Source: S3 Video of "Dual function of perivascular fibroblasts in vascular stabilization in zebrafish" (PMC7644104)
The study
The authors use live imaging, cell ablation and mutants to study cells associated with the intersegmental vessels (ISVs) in the trunk of zebrafish embryos, including perivascular fibroblasts and pericytes.

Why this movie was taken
It is one of the time-lapse recordings used to follow individual cells along ISVs. The embryo is nkx3.1:Gal4; UAS:NTR-mCherry; pdgfrb:GFP, anaesthetised and mounted in agarose, with no ablation drug mentioned for this movie. Red (mCherry) marks the sclerotome and its descendants, because the protein persists. Green (GFP) reports pdgfrb expression; pdgfrb is an established pericyte marker gene. The vessels have no fluorescent marker of their own. Three panels show the same field: merge (left), red (middle), green (right). Confocal imaging ran from 54 to 76 hours post fertilization, one time point every 15 min; the printed clock is hh:mm from the start of the movie. Arrows mark two cells followed by the authors; notched arrowheads mark features they point out. Scale bar 25 µm.

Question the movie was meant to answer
What happens to the marker levels, shape and position of the followed cells over the recording?

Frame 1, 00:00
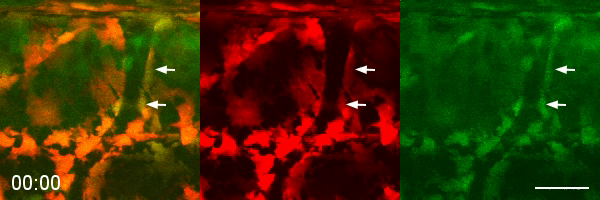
An intersegmental vessel (ISV) carries blood between the trunk's main axial vessels and its dorsal network, running along the boundary between neighbouring somites. Its endothelium is unlabelled here, so the vessel is probably the dark, near-vertical column bordered by labelled cells. The sclerotome supplies fibroblasts that settle around such vessels. Because mCherry persists, it records that ancestry even after nkx3.1 expression falls, whereas pdgfrb:GFP reports the activity of a gene encoding a PDGF receptor. In other vessels, endothelial PDGF-B signals through this receptor to support pericyte recruitment and expansion. Without the prodrug, NTR should be harmless, so this movie tests what sclerotome-derived cells normally become: do they stay fibroblasts, or raise pdgfrb and take on pericyte form?

At 54 hpf, both followed cells already lie along the same side of the vessel. The upper cell is long and slender, parallel to the vessel wall; the lower sits near a dense group of strongly mCherry-positive cells. Both carry modest mCherry, consistent with sclerotome origin, and weak pdgfrb:GFP only somewhat above the surrounding tissue. Low GFP is also present in many neighbouring sclerotome-derived cells, so the reporter alone does not identify a pericyte. Their fate is still open at this point.

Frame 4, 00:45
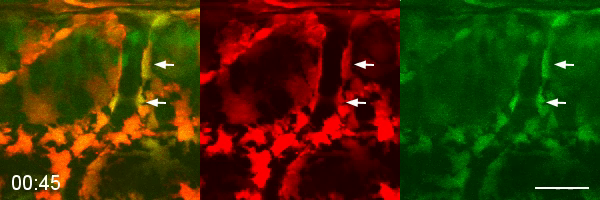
The two followed cells stay on the vessel wall while the fibroblast population around them keeps remodelling. The upper cell's body looks somewhat thicker and better defined, still stretched along the vessel, and the lower cell keeps its place near the ventral fibroblasts. Their pdgfrb:GFP is slightly clearer, but so is GFP in the cell across the vessel and in the dorsal cell. A small change in focus could therefore explain it, and it is too early to call pdgfrb upregulation.

The most dramatic change is in an unmarked sclerotome-derived cell beside the dorsal part of the vessel. It pulls in its edges and becomes a smooth, bright sphere at 00:15; by 00:30 the sphere is gone and irregular, spread mCherry-positive material occupies its place. Such fast rounding and re-spreading probably reflects mitosis, with cortical tension rounding the cell before it re-adheres, although two daughters cannot be resolved. Death is less likely, since spread mCherry-positive material persists there at 00:45. The ventral fibroblasts only adjust their ragged edges.

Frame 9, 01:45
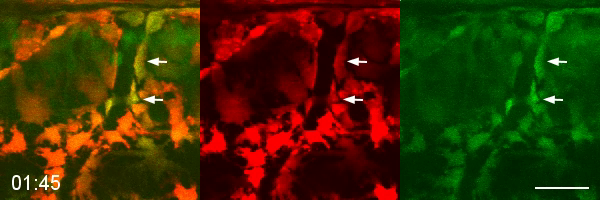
A third vessel-associated cell, unmarked and at the dorsal end of the ISV, probably divides. It carries both mCherry and pdgfrb:GFP. At 01:15 it thickens over the top of the vessel, by 01:30 it is a smooth oval, and at 01:45 two rounded bodies lie there, one over the vessel and one beside it. Rounding followed by a pair within about half an hour fits mitosis better than migration, although a neighbour moving into focus is not excluded. If so, sclerotome-derived cells with pdgfrb reporter activity can still add to the perivascular population by proliferating.

The followed cells neither divide nor leave the wall. The upper stays stretched along the vessel; the lower becomes more sharply pointed, probably by extending processes along the wall. Their pdgfrb:GFP remains visible without a convincing rise, so pericyte commitment is still unproven. The ventral fibroblasts keep remodelling their edges, with one extending a tapered protrusion, but hold their places.

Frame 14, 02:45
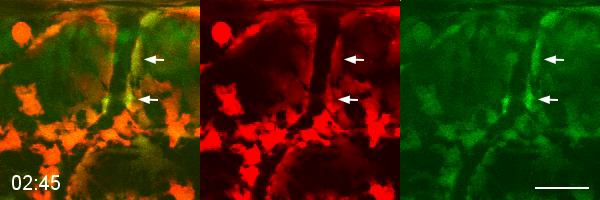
Two sclerotome-derived cells away from the vessel now round up, and at least one is probably dividing. The cell over the myotome is broad and faint, with long processes. By 02:15 its body is condensing; by 02:30 it has lost its processes and is compact, and by 02:45 it is elongated with a waist, as expected if cytokinesis is beginning. The dorsal cell follows, shrinking from a spread, textured shape into a smooth sphere by 02:45. Cortical contraction would thicken a flat cell and concentrate its mCherry, so the sudden brightness, and the faint GFP that comes with it, need not mean new expression. Early apoptosis also rounds cells, so two separated daughters are still needed as proof.

The body over the dorsal ISV is gone by 02:00 and its partner flattens, so that earlier division remains unconfirmed. The followed cells hold the wall, and they may be starting to differ. The lower one's pdgfrb:GFP has crept up by about a fifth since 01:45 while its mCherry and the GFP of the ventral fibroblasts stay level, a small change but possibly the first sign of upregulation. The upper stays slender and shows no convincing rise.

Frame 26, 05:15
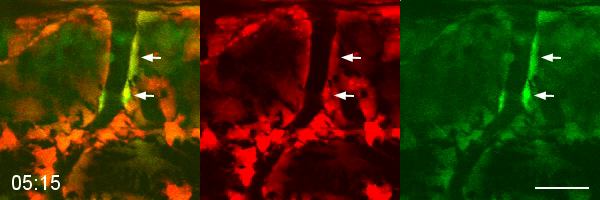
The followed cells now appear to be raising pdgfrb expression. GFP in the lower cell climbs by about a third between 02:45 and 04:00 and is close to the top of the display range by 05:00; the upper cell starts from about 03:15 and gains roughly half by 05:15. The fibroblasts and the dorsal GFP-positive cell stay level, and mCherry in the followed cells changes much less than GFP. Refocusing or cell thickening should lift both markers together, so increased reporter transcription is more likely. The cell across the vessel brightens from about 05:00, so the shift may be shared by wall-associated cells, perhaps through a vessel-derived cue. Both followed cells keep the wall, which fits early pericyte differentiation without proving it.

Meanwhile the fibroblast population is proliferating. Both cells that rounded earlier are replaced by 03:15 by two dimmer, flattened bodies, making apoptosis unlikely. One ventral fibroblast rounds at 03:30 and spreads again by 04:00, possibly another mitosis. Its neighbour is clearer: it becomes compact by 04:00 to 04:15, elongates at 04:30, and by 04:45 has become two compact, strongly mCherry-positive bodies that persist side by side at 05:15, as expected of daughters. These cells keep low GFP, so dividing as a fibroblast and raising pdgfrb are separate behaviours here.

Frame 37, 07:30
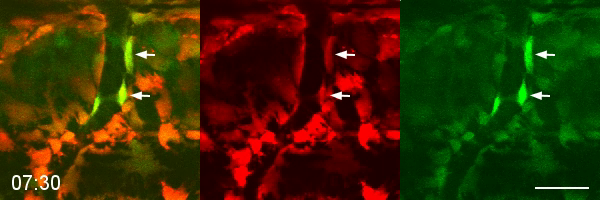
The two followed cells are moving further toward a pericyte state. The upper cell's pdgfrb:GFP keeps climbing to near the display ceiling by 07:30 while its mCherry stays level; the lower cell has been at that ceiling since about 05:15, so any further gain there cannot be read, and its mCherry fades slightly. Since both still touch the vessel, this fits differentiation in place. The upper cell also changes shape: its long strip of cytoplasm gathers from about 06:15 into a shorter, thicker body with thin extensions along the wall, so some of its GFP gain may be concentration. The lower cell becomes a sharply pointed wedge.

A faint band crosses the vessel between the lower cell and the bright cell opposite. It is not new: it has carried weak mCherry, and barely visible GFP, since the first hour. Now its GFP strengthens to about twice its earlier level while its mCherry does not, as expected if an existing process across the endothelium belongs to a cell that is raising pdgfrb.

The mCherry-positive lining higher on the opposite wall stays low in GFP, so vessel contact alone does not explain the rise, narrowing my earlier suggestion of a shared response.

A spread cell ventral to the fibroblast row becomes a sphere at 06:45 to 07:00 and flattens from 07:15 into what look like two stacked bodies, probably daughters.

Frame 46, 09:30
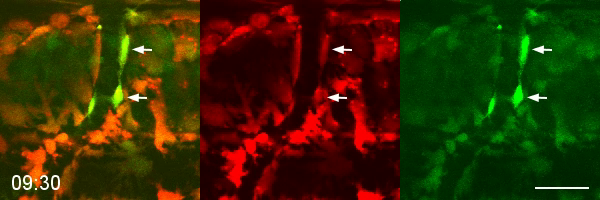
The two followed cells are consolidating a pericyte-like form. Their pdgfrb:GFP stays far above that of nearby fibroblasts, but both bodies are now at the display ceiling, so neither a further rise nor a small loss could be seen. The lower cell is a compact, diamond-shaped body that holds its place. The upper body creeps dorsally by about 2 µm as its ventral end draws in, and a thin GFP-positive strand becomes clearer along the wall between the two from about 08:15. It may be a process left or extended by either cell, and contact cannot be resolved. The faint band across the vessel persists and gains GFP, which supports a stable circumferential process over a passing protrusion. Known pericytes have this protruding body with slender processes.

A small GFP-bright spot atop the opposite wall becomes obvious at 08:30 and remains, perhaps the tip of a process from a cell outside the plane.

The fibroblasts behave differently: by 09:30 the central ventral group has extended dorsally toward the lower cell, and the lateral ones stretch into a longer column. They keep strong mCherry and low GFP, so proximity to the vessel still does not predict pdgfrb activation. A dorsal sclerotome-derived cell condenses at 09:15 and is a smooth sphere at 09:30, probably entering mitosis.

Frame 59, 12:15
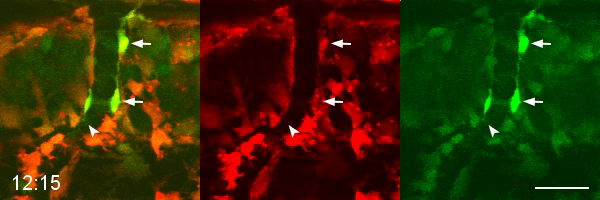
The followed cells are refining pericyte-like anatomy: their cytoplasm gathers into bodies while slender processes keep hold of the vessel. The upper cell shortens into a rounded, bulging body by 12:15, about 2 µm further dorsal, with a thin pdgfrb:GFP-positive strand drawn out along the wall toward the lower cell. At its other end it joins GFP-rich branches that grow from about 09:45 to 11:30 over the dimmer body of the dorsal cell at the top of the ISV, probably the upper cell's leading process. The lower cell stretches into a wedge by 11:00. Its mCherry becomes thin and speckled while GFP stays at the display ceiling, probably because old reporter is being diluted or sequestered in lysosomes.

The cell opposite matures too. A thin GFP-positive process, glimpsed at 09:30, runs ventrally from it along the vessel from 11:30, where the authors' notched arrowhead points. The band across the vessel persists, and a fainter arc above it recurs from 11:30 to 12:15, so a second process may be crossing the endothelium.

The GFP spot atop the opposite wall is gone by 11:00, weakening my suggestion of a lasting process tip. The fibroblasts retain strong mCherry and low GFP while remodelling, so the two states remain distinct.

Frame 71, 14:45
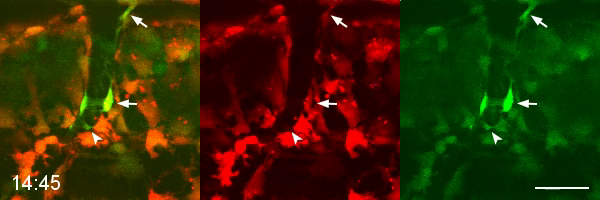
The upper followed cell is now migrating along the vessel, so pdgfrb activation has not fixed it in place. Its body stretches dorsally by 13:00 and by 13:30 has reached the top of the ISV, roughly 12 µm in an hour. It travels toward a branched dorsal process already present at 12:15, so the cell probably pulls its nucleus and cytoplasm along an established adhesive track, leaving a thin trailing process. By 14:45 the body is slender and dimmer in both markers, as expected if it is spreading or leaving the focal plane; loss of pdgfrb expression need not be involved. The strand toward the lower cell fades as it leaves, suggesting that much of it belonged to the upper cell.

The lower cell stays put, GFP-rich and tapered. The cell opposite extends its ventral process to the fibroblast edge by 13:00, and by 14:45 it curves beneath a dark rounded space. With the persistent band across the vessel, this probably shows pericyte processes wrapping the endothelium.

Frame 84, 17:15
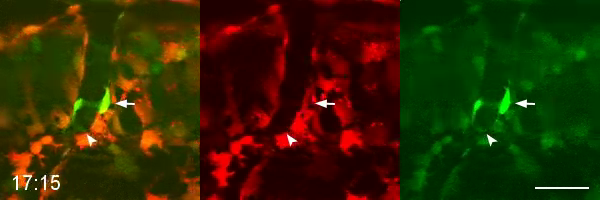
The upper followed cell has probably continued its dorsal migration, taking its body beyond the imaged part of the vessel. Its pdgfrb:GFP-positive body is still visible at the dorsal end of the ISV at 15:00; by 15:30 only a thin strand remains along the wall, thinning to faint remnants by 17:15. That sequence fits a cell withdrawing or stretching out its trailing process. It shows no rounding or fragments to suggest death, but once the body is out of view, neither its fate nor its pdgfrb activity can be read.

The lower cell and its opposite neighbour remain anchored and GFP-rich, so migration is not shared by all these pericyte-like cells. Between 15:15 and 16:00 the curved process beneath the dark space is at its brightest and, with the band and the lower cell, nearly encloses a space about the width of the vessel, the strongest sign so far of processes wrapping the endothelium. The curve then thins and is faint by 17:15, through retraction or loss of focus, while the band stays. The opposite body shortens and bends toward that band, strengthening the link between them. Its mCherry has fallen by nearly half since 04:00, whereas the GFP-low lining higher on the same wall keeps its mCherry, so bleaching alone does not explain the loss.

The lower cell's thin dorsal tip lengthens around 16:00 and is shorter by 17:15. The ventral fibroblasts change little and stay mCherry-rich.

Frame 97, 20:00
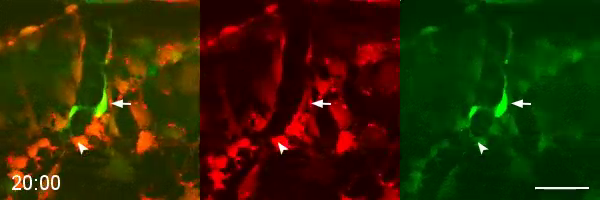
The lower followed cell is growing along the vessel while its body stays anchored, another step in pericyte-like shaping. Its dorsal tip, short again at 17:30 to 18:45, draws out into a slender pdgfrb:GFP-positive process by 19:15 and reaches further by 20:00, to about 12 to 13 µm from the middle of the body. It had reached a similar length around 16:00 and drawn back, so this is renewed extension by a process that probes the wall, not its first outgrowth. Its body keeps strong GFP and little mCherry of its own, so reporter state holds while shape changes. Above it, a thin beaded GFP strand reappears along the same wall from 19:15. This is probably the upper cell's trailing process re-extending or returning to focus; its body remains unseen, and a gap of about 5 µm prevents me from calling contact with the lower cell.

The opposite cell and the band across the vessel again partly encircle the dark rounded space, with a faint curve beneath it, clearest at 19:15 and 20:00. The return of this curve suggests that focus explains some of its fading.

A dorsal mCherry-positive cell condenses from 17:45, is compact and notched at 18:00 to 18:15 and has spread by 18:30, possibly mitosis, though no daughters are resolved. The ventral fibroblasts stay mCherry-rich.

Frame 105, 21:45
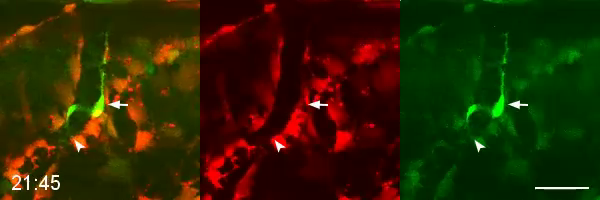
The lower followed cell finishes the recording with classic pericyte-like anatomy: a compact pdgfrb:GFP-rich body on the vessel and a long, thin process along its wall. Its dorsal process lengthens through 20:45 and closes most of the gap to the beaded strand above by 21:00, although the image also sharpens then. By 21:45 the two line up over a little more than 30 µm from the lower body, approaching the dorsal end of the ISV, with a dim break of about 3 µm still between them. Some of the dorsal strand may therefore belong to this cell, rather than only to the upper cell's trailing process; overlap and contact look alike here. The upper cell's body stays out of view.

The opposite cell spreads into a smoother arc over the dark rounded space by 21:45, probably by flattening against the endothelium, while the curve beneath it remains too faint to judge.

At nearly 76 hpf, ventral fibroblasts remain mCherry-rich and low in GFP. The movie thus supports sclerotome-derived cells raising pdgfrb and becoming pericyte-like, though it does not test pericyte function.

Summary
Sclerotome-derived fibroblasts surround the intersegmental vessel, and some cells on its wall take on a pericyte-like state while others keep a fibroblast state. At 00:00 both followed cells already lie along the wall, with modest mCherry and weak pdgfrb:GFP. Nearby mCherry-positive cells remodel and divide: two that round at 02:45 are replaced by flattened pairs by 03:15, and a ventral fibroblast becomes two persistent bodies by 04:45. GFP rises slightly in the lower cell by 02:45, clearly by 04:00, and in the upper from 03:15. Both reach the display ceiling, the lower near 05:15 and the upper near 08:00. Their cytoplasm gathers into compact bodies with thin processes. The cell opposite brightens from 05:00; a band across the vessel, present from the start, gains GFP, and processes nearly enclose a vessel-wide space at 15:15 to 16:00. The upper cell creeps dorsally, then moves about 12 µm between 12:30 and 13:30, and its body is out of view by 15:30. The lower stays and, from 19:15, re-extends a slender process. In zebrafish, Notch is needed for mural cell emergence, whereas PDGF-B mainly supports later migration and proliferation (PMC8537713); neither is tested here. Ventral fibroblasts stay mCherry-rich and low in GFP.

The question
The movie answers this clearly for the lower cell and partly for the upper. Both at least double their pdgfrb:GFP within about eight hours, while fibroblast GFP stays flat; saturation hides the full rise and any later change. mCherry changes far less: it falls gradually in the lower cell, and rises only modestly in the upper as its body compacts. Both change from strips or wedges on the wall into protruding bodies with slender processes. The lower cell keeps its position and high GFP to 21:45, ending with a long dorsal process. The upper cell drifts dorsally for hours, reaches the dorsal end of the vessel by 13:30, is dimmer at 14:45, and its later fate is unseen. Pericyte-like differentiation in place is well supported; pericyte function and the cells' earlier history are not tested.

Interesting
1. Wall contact does not predict activation: the mCherry-positive lining higher on the opposite wall stays low in GFP and keeps its mCherry, while three cells brighten and the opposite one loses about half its mCherry. Local Notch activation could select cells, since it accompanies pdgfrb upregulation in zebrafish trunk mural precursors (PMC8537713). I am fairly confident of the difference, not its cause. Photoconvert individual wall cells before 54 hpf, track their fates with a Notch reporter, and block Notch in single cells.

2. The cell opposite, the band and a ventral curve nearly close around a dark rounded space near the vessel base (15:15 to 16:00). They may encircle a vessel branch or bend, supporting a vulnerable junction. Confidence is moderate, because the endothelium is unlabelled and the curve comes and goes. Add a kdrl reporter and reconstruct it in 3D.

3. The lower cell's process lengthens, shortens and lengthens again after the upper body leaves, perhaps because pericytes share vessel territory by mutual contact. Confidence is low: one example, an earlier extension while the upper cell was still present, and a dorsal strand that may belong to either cell. Label the cells in different colours, laser-ablate the upper one, and measure its neighbour's growth.

